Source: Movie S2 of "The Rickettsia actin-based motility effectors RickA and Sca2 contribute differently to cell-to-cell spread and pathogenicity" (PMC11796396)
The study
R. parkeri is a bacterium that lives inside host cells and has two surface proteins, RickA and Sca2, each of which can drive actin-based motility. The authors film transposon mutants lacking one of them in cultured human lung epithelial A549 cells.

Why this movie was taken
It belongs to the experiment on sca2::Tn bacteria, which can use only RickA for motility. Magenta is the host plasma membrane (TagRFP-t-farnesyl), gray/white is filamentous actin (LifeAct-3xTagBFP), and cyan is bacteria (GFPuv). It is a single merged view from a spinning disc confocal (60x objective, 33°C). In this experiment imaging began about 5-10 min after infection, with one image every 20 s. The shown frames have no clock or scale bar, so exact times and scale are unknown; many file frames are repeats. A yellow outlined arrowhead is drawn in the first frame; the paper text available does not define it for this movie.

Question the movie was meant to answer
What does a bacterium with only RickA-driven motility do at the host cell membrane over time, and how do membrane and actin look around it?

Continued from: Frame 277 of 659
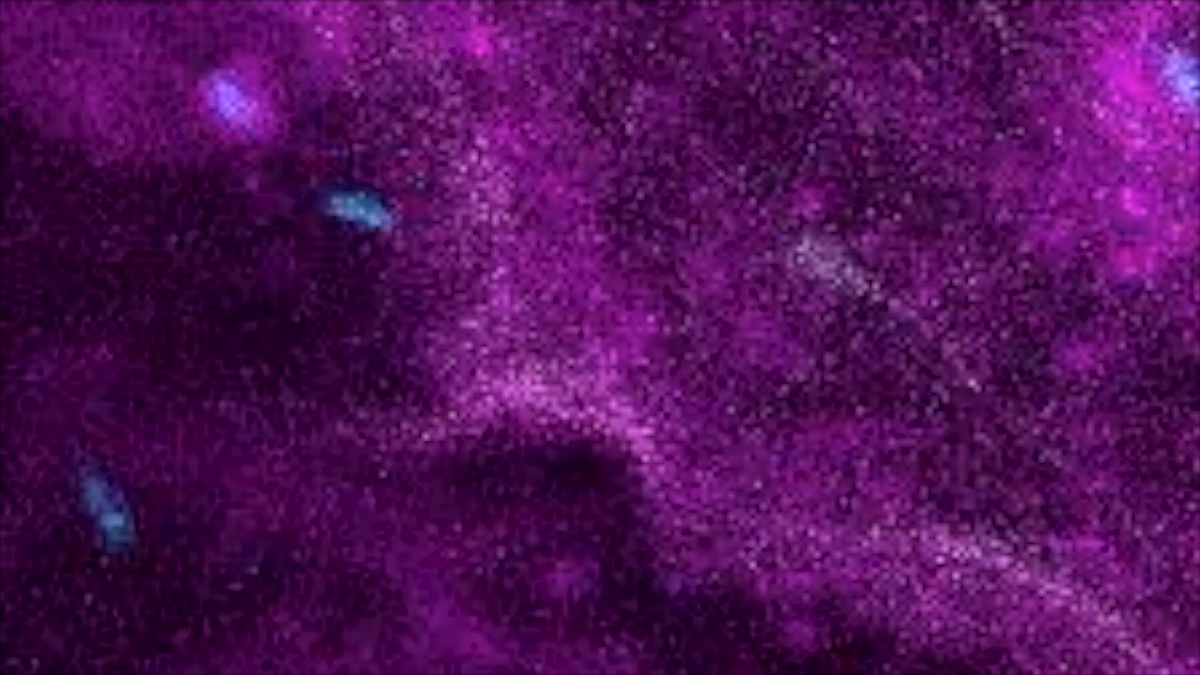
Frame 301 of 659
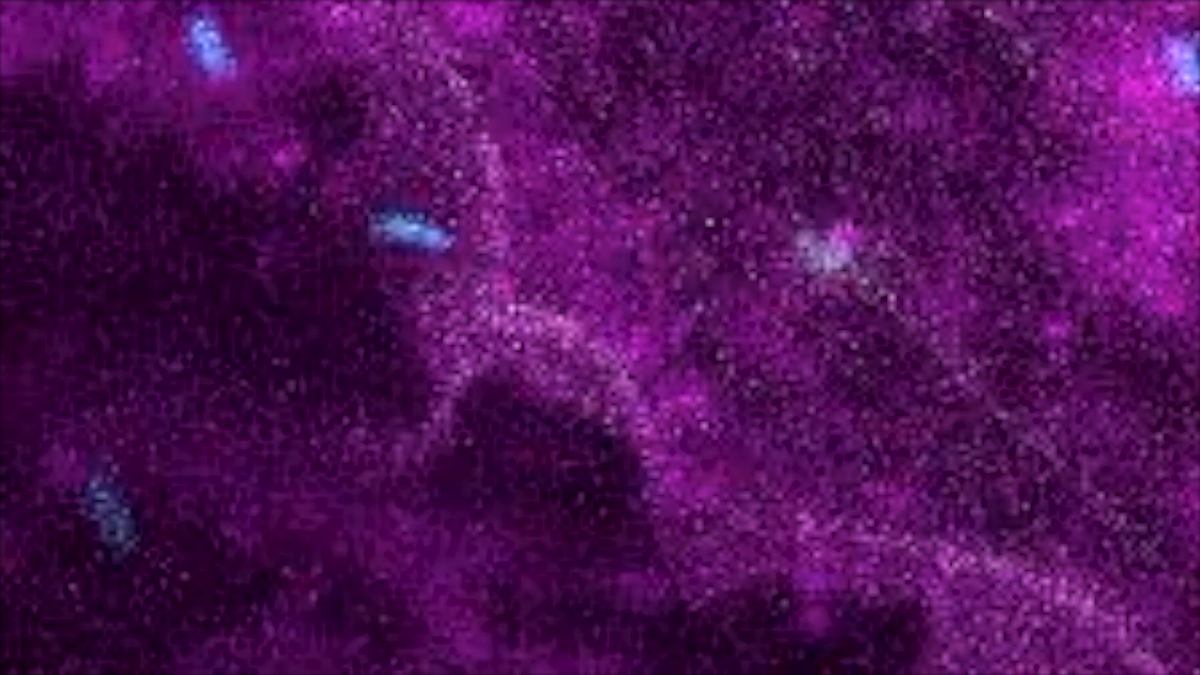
The strand that led to the lost bacterium shifts with the host edge rather than disappearing, as expected of a protrusion stalk still anchored in the cortex. It first becomes a crisp LifeAct line, faintly backed by farnesyl membrane, continuous with the arc along the concave edge. It then swings to point more steeply away from the lamella and forms the arch's outer leg. The concave edge meanwhile retreats farther inward and steepens. Cortical actin pulled taut by myosin between remaining adhesions would produce such an arc, and the same tension would load the stalk; the leg could still be a retraction fibre. No GFPuv signal returns at its tip, so the bacterium's fate is unknown.

Another tailless bacterium beside the lamella moves less than its own length toward the cell in two steps, rocking slightly. With no trailing LifeAct, it is probably loosely tethered to the surface or carried by host membrane. The membrane-associated neighbour moves farther into its own cell and loses much of its farnesyl halo; unwrapping or a focus change could explain this.

The deeper LifeAct focus compacts beside a farnesyl-rich spot. Without displacement, this is local actin–membrane remodelling, not motility.

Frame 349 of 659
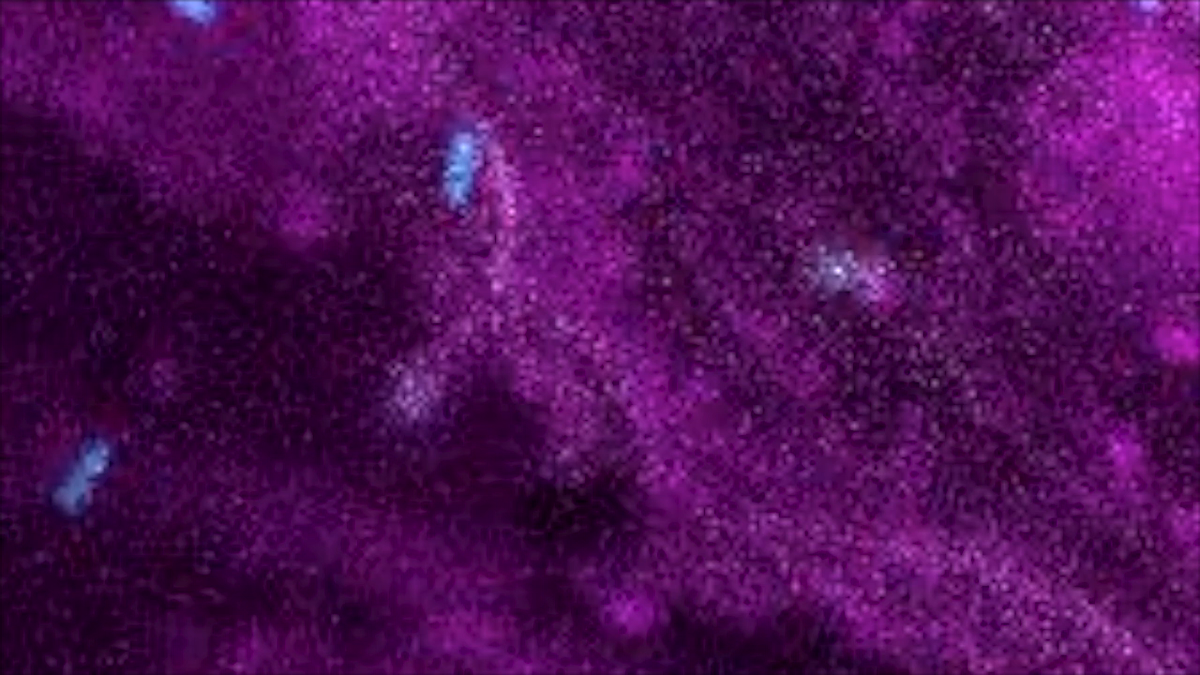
An actin-rich focus carrying bacterial GFPuv comes into view at the end of the arch's outer leg, so the lost motile bacterium is probably returning to focus at the tip of its stalk. The strand first becomes diffuse; LifeAct then gathers at its far end, near the bacterium's last position, and the focus compacts while shifting about half a body length toward the lamella. Its GFPuv, absent until the last step, now matches that of the deeper bacterium, and host actin arcs elsewhere show none, which argues against a mere adhesion. It stayed outside the plane for over two minutes, so identity is inferred from position and the strand.

The concave edge loses its crisp LifeAct arc and partly fills in, as expected if contractile tension eases and protrusion resumes.

The tailless bacterium beside the lamella swings in against the host edge. Its inner pole approaches the LifeAct-rich side margin, then slides along it while the outer pole swings round, leaving the rod nearly parallel to it. The curved LifeAct strand beside it was there before it arrived and runs along its flank rather than trailing behind, so host cortical actin is likelier than a RickA tail. This could be attachment before uptake, but no membrane cup is visible. A more distant tailless bacterium also turns abruptly, which fits passive tumbling.

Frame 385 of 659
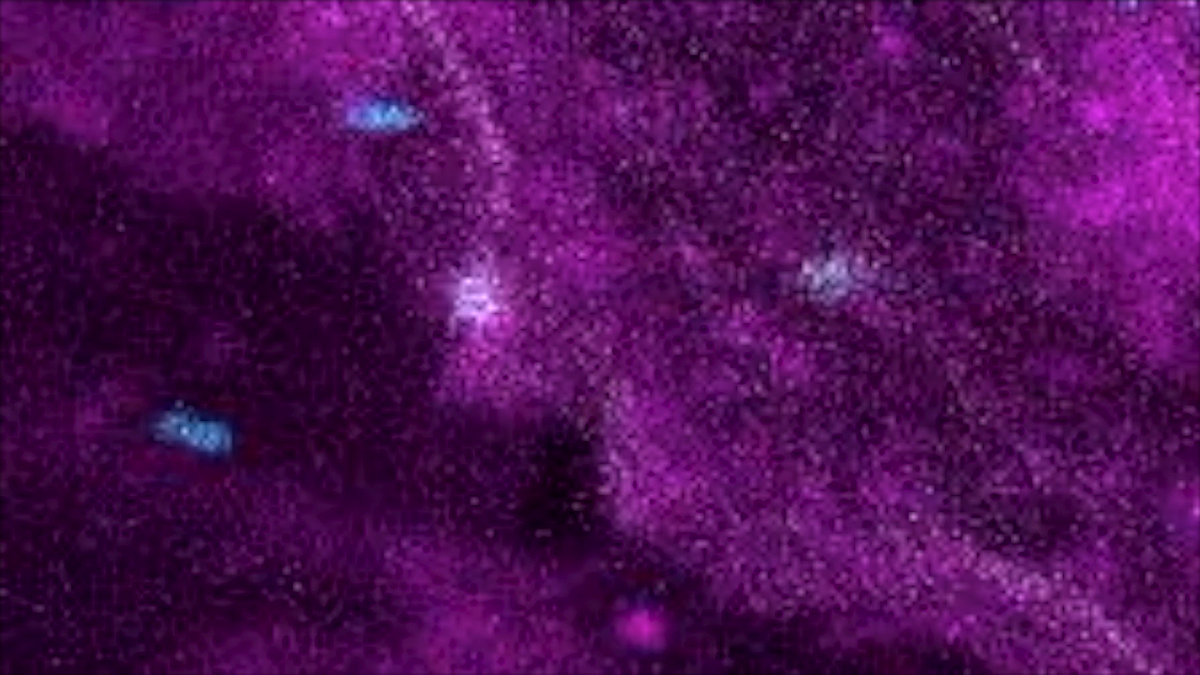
The host cell reels the GFPuv-carrying focus back from the end of the arch's outer leg, most simply the motile bacterium returning as its protrusion collapses. The focus travels about 1.4 body lengths in one minute, over half of it in the first step, until it reaches the lamella's side margin. The leg shortens with it and merges into the edge. LifeAct around it roughly triples as it approaches, so actin is gathering on the bacterium or in the membrane folding round it; farnesyl membrane bunches on its cell-facing side, then below it. Without a trailing tail, membrane tension or cortical contraction is likelier than RickA thrust. A contracting host adhesion would not carry GFPuv, but no rod shape is resolved, and the earlier gap in tracking leaves a different bacterium possible.

The lamella fills the arch by advancing, then a steep notch reopens beside the focus, so edge cycling continues.

The bacterium that swung against the side margin pivots away and ends nearly perpendicular to it, clear of the LifeAct strand. The strand stays with the cell, supporting host cortical actin and weakening the uptake idea. The distant tailless bacterium also turns and drifts, probably passively. The deeper bacterium stays put, its farnesyl spot fading.

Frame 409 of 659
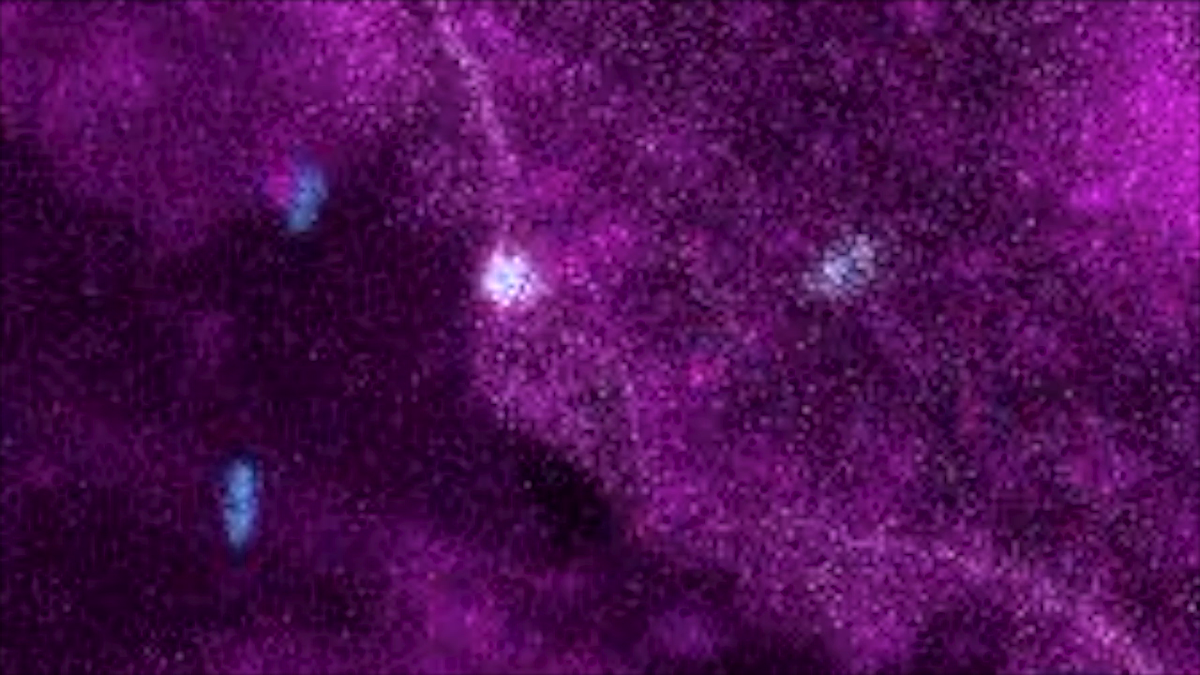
The host cell draws the actin-coated bacterium farther into its side margin. In two small steps it moves inward and slightly away from the old arch, while its LifeAct coat brightens by about half and becomes rounder around a core mixed with GFPuv, as if the rod were seen end-on. The growing coat suggests that RickA–Arp2/3 is assembling actin again, or that host cortex is closing round the bacterium. Such an even coat would give little net thrust, and no tail trails behind. The LifeAct strand along the margin straightens toward the bacterium, as expected of a cortical cable under tension, so host pulling remains the likelier mover. Identity with the lost bacterium is probable, not proven.

The farnesyl-rich lobe below the bacterium withdraws while the notch beside it fills, leaving a straighter, oblique edge, probably through combined tension and protrusion.

The deeper bacterium becomes more clearly rod-shaped and tilts without travelling. The two tailless bacteria outside the lamella swing and drift; the nearer one moves away from the margin beside a farnesyl patch, arguing further against uptake there.

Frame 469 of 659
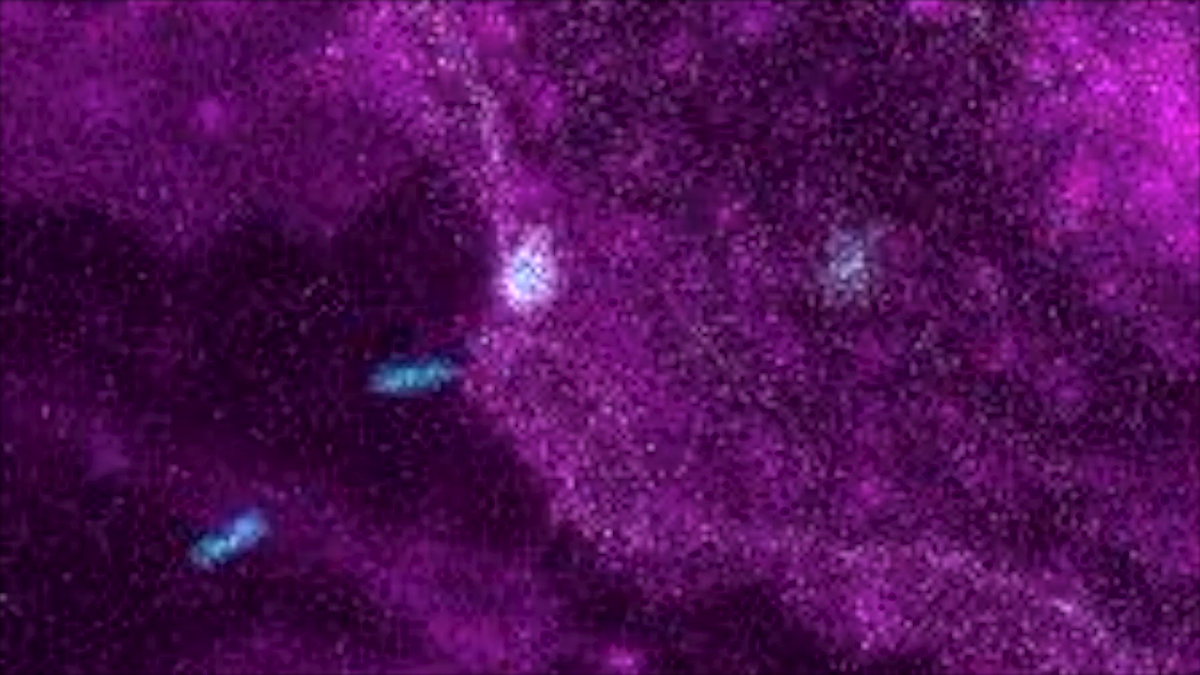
The actin-coated bacterium stays lodged at the host margin, with little further inward movement after an early small step. Its coat passes its peak: LifeAct is brightest one step into the interval, then falls by about a quarter while the GFPuv core becomes more distinct and slightly elongated along the edge. Actin gathered during the return is therefore being shed as the rod turns into plane, though turning alone could spread the signal. Farnesyl at the rim is no higher than in the surrounding lamella, so no membrane wrap is shown, although the bright LifeAct could mask one. RickA–Arp2/3 may still be assembling actin there, yet no tail or displacement shows net thrust.

Below it, the lamella first retracts into a smooth slope, then advances again as a rounded lobe, while the LifeAct strand above becomes less crisp, perhaps as cortical tension eases.

The nearer tailless bacterium leaves the farnesyl patch, turns steadily through more than a right angle and travels over two body lengths until one pole meets this lobe. Drift or a tether is likelier than actin propulsion. Its return qualifies my argument against uptake: contact is renewed, though no membrane cup is visible. The deeper bacterium dims and stays put.

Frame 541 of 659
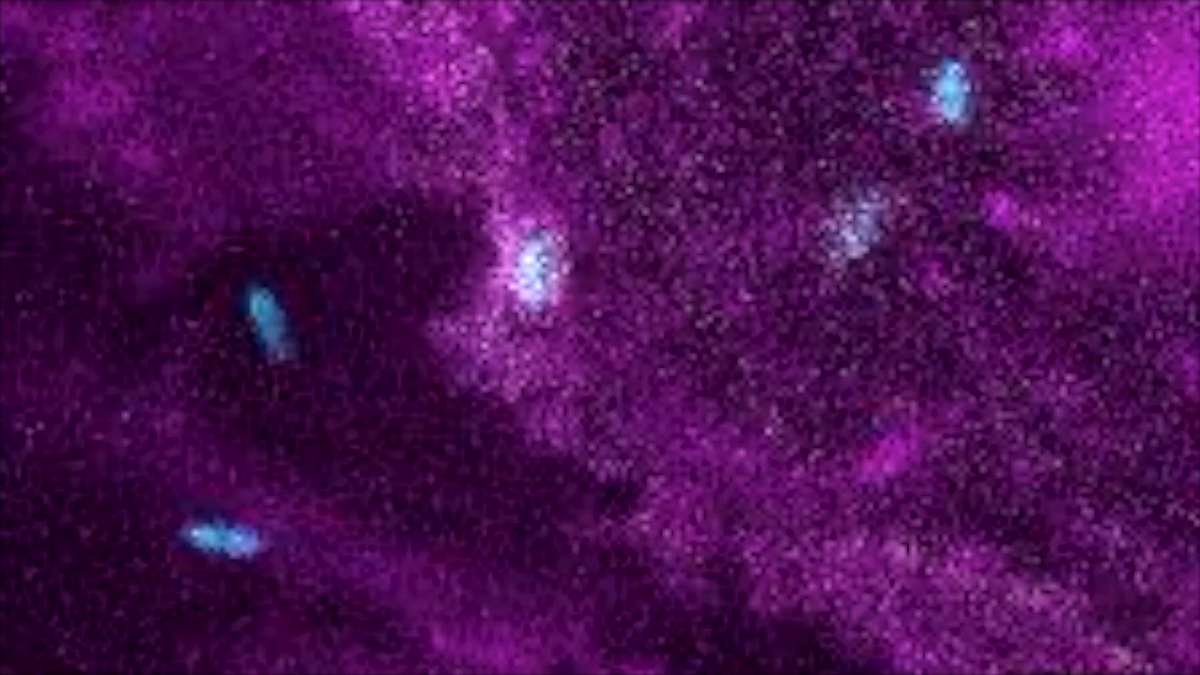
The two actin-associated bacteria remain held in the host cell while bare ones wander freely. At the margin, the coated bacterium now lies in plane as a recognizable rod with a distinct GFPuv core, and its LifeAct no longer reaches its earlier peak. The coat still surrounds it and it barely moves, so RickA–Arp2/3 may be building a coat too even to push, or host cortical actin may be caging it. The deeper bacterium also looks more rod-like inside its LifeAct halo, tilting and shifting slightly without a tail.

The nearer tailless bacterium pivots parallel to the margin, passes the coated one, reaches the neighbouring cell's edge, then drifts back into the gap. This looping is probably extracellular drift, so its contact with the lobe was transient and did not lead to uptake. Another bacterium enters focus beside the farnesyl-rich region, moving and turning in steps without a tail, perhaps over the cell surface.

The lobe beneath the coated bacterium narrows to a short point as the adjoining edge recedes, then the notch beside it partly refills, continuing the edge cycling.

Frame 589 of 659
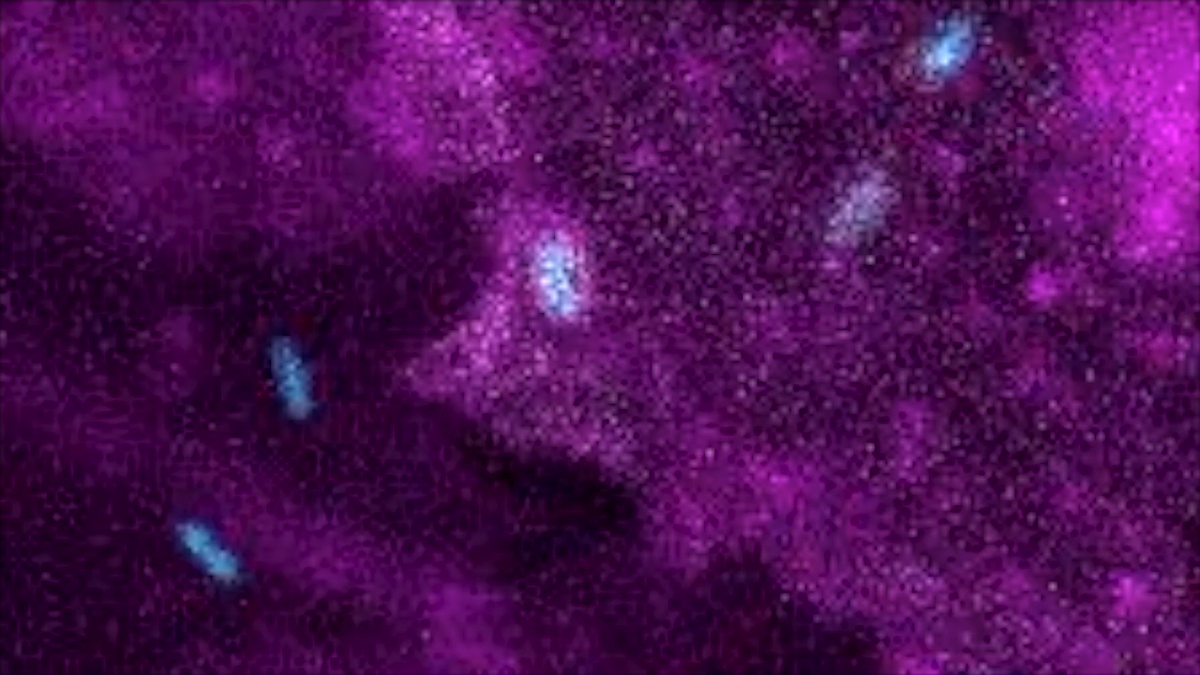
Host actin keeps holding the bacterium at the margin without driving it. LifeAct and GFPuv stay superimposed along the whole rod, with no stable one-sided tail, and it shifts only a fraction of its length inward. RickA–Arp2/3 may be assembling a balanced coat, or cortical actin may be caging it; nothing shows a second symmetry break like the one that started its earlier run.

The lamella extends beside it. The lobe first blunts, then grows outward into a pointed projection, leaving a wider strip of farnesyl- and LifeAct-rich cell edge between bacterium and gap. Because this projection grows away from the bacterium and carries none at its tip, host protrusion is likelier than bacterial pushing, while the edge beneath it recedes.

The loose tailless bacterium approaches the lobe, swings toward the notch and drifts back, again without uptake. The one near the farnesyl-rich region travels over the cell and back, dimming on the way and ending reoriented and tailless, consistent with passive movement at the surface. The deeper bacterium tilts slightly in its LifeAct halo but does not travel.

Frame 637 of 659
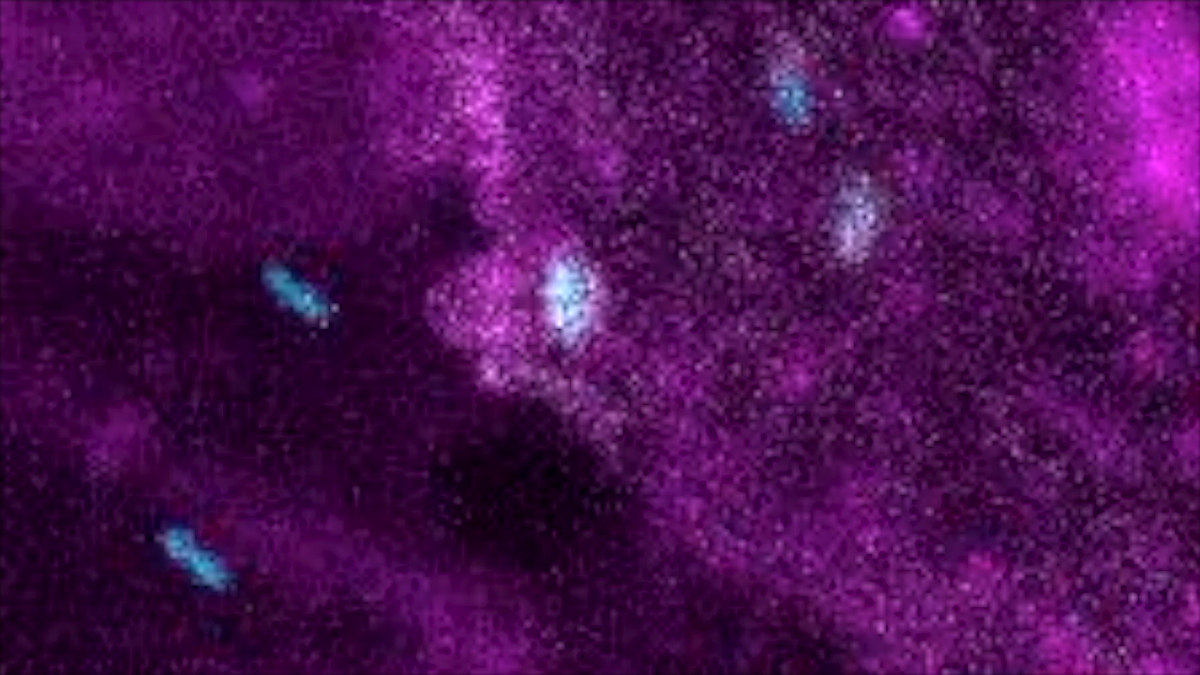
The host cell withdraws its pointed projection and replaces it with a rounded lobe, while the actin-coated bacterium beside it still does not motor. The projection first shortens into a blunt, farnesyl- and LifeAct-rich stub, as if membrane and cortex were being gathered in. The stub then broadens and bulges outward alongside the bacterium as the edge beneath it recedes. Renewed Arp2/3-driven protrusion could produce this, but so could a pressure-driven, bleb-like bulge. The bacterium stays behind the lobe rather than at its tip, so bacterial thrust is an unlikely cause.

LifeAct still covers the whole rod, which turns slightly and shifts only a fraction of its length, so the balanced-coat and caging explanations both stand. The deeper bacterium likewise tilts in place without a tail.

The loose tailless bacterium swings past its distant neighbour, turns through roughly a right angle and drifts back, again without uptake. The one near the farnesyl-rich region crosses the cell in steps, turning as it goes and nearing the deeper bacterium, with no tail behind it, so it is probably drifting over the surface.

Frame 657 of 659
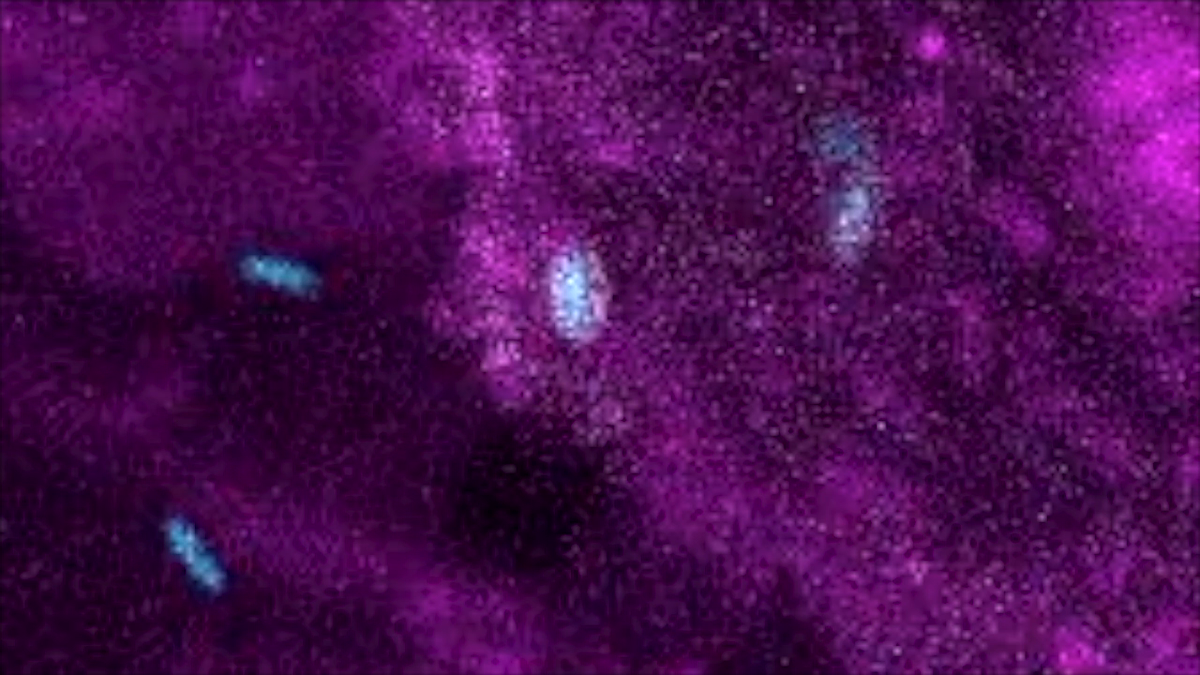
The host cell flattens its rounded lobe, while the actin-coated bacterium behind it stays put. In a single step the bulge loses its bright, domed outline and its farnesyl and LifeAct signal spreads into a narrower strip along the margin. Recoil of cortex and membrane under tension is probable; so brief a bulge suits either a bleb-like event or a short Arp2/3-driven protrusion.

The bacterium tilts slightly, and its GFPuv core now stands out from a LifeAct rim that is clearest on the inward flank. Actin along a flank rather than behind a pole would give little lengthwise thrust, and a single step cannot show a new symmetry break. The deeper bacterium holds position without a tail. The dim bacterium near it drifts to its pole, and the loose one turns, both probably passively.

As the movie closes, RickA-dependent motility has appeared as one turning run that pushed beyond the host edge and left a strand, at whose end a GFPuv-carrying, actin-coated bacterium was later drawn back. The push therefore probably ended in a collapsed protrusion rather than in spread; no transfer to a neighbour was seen.

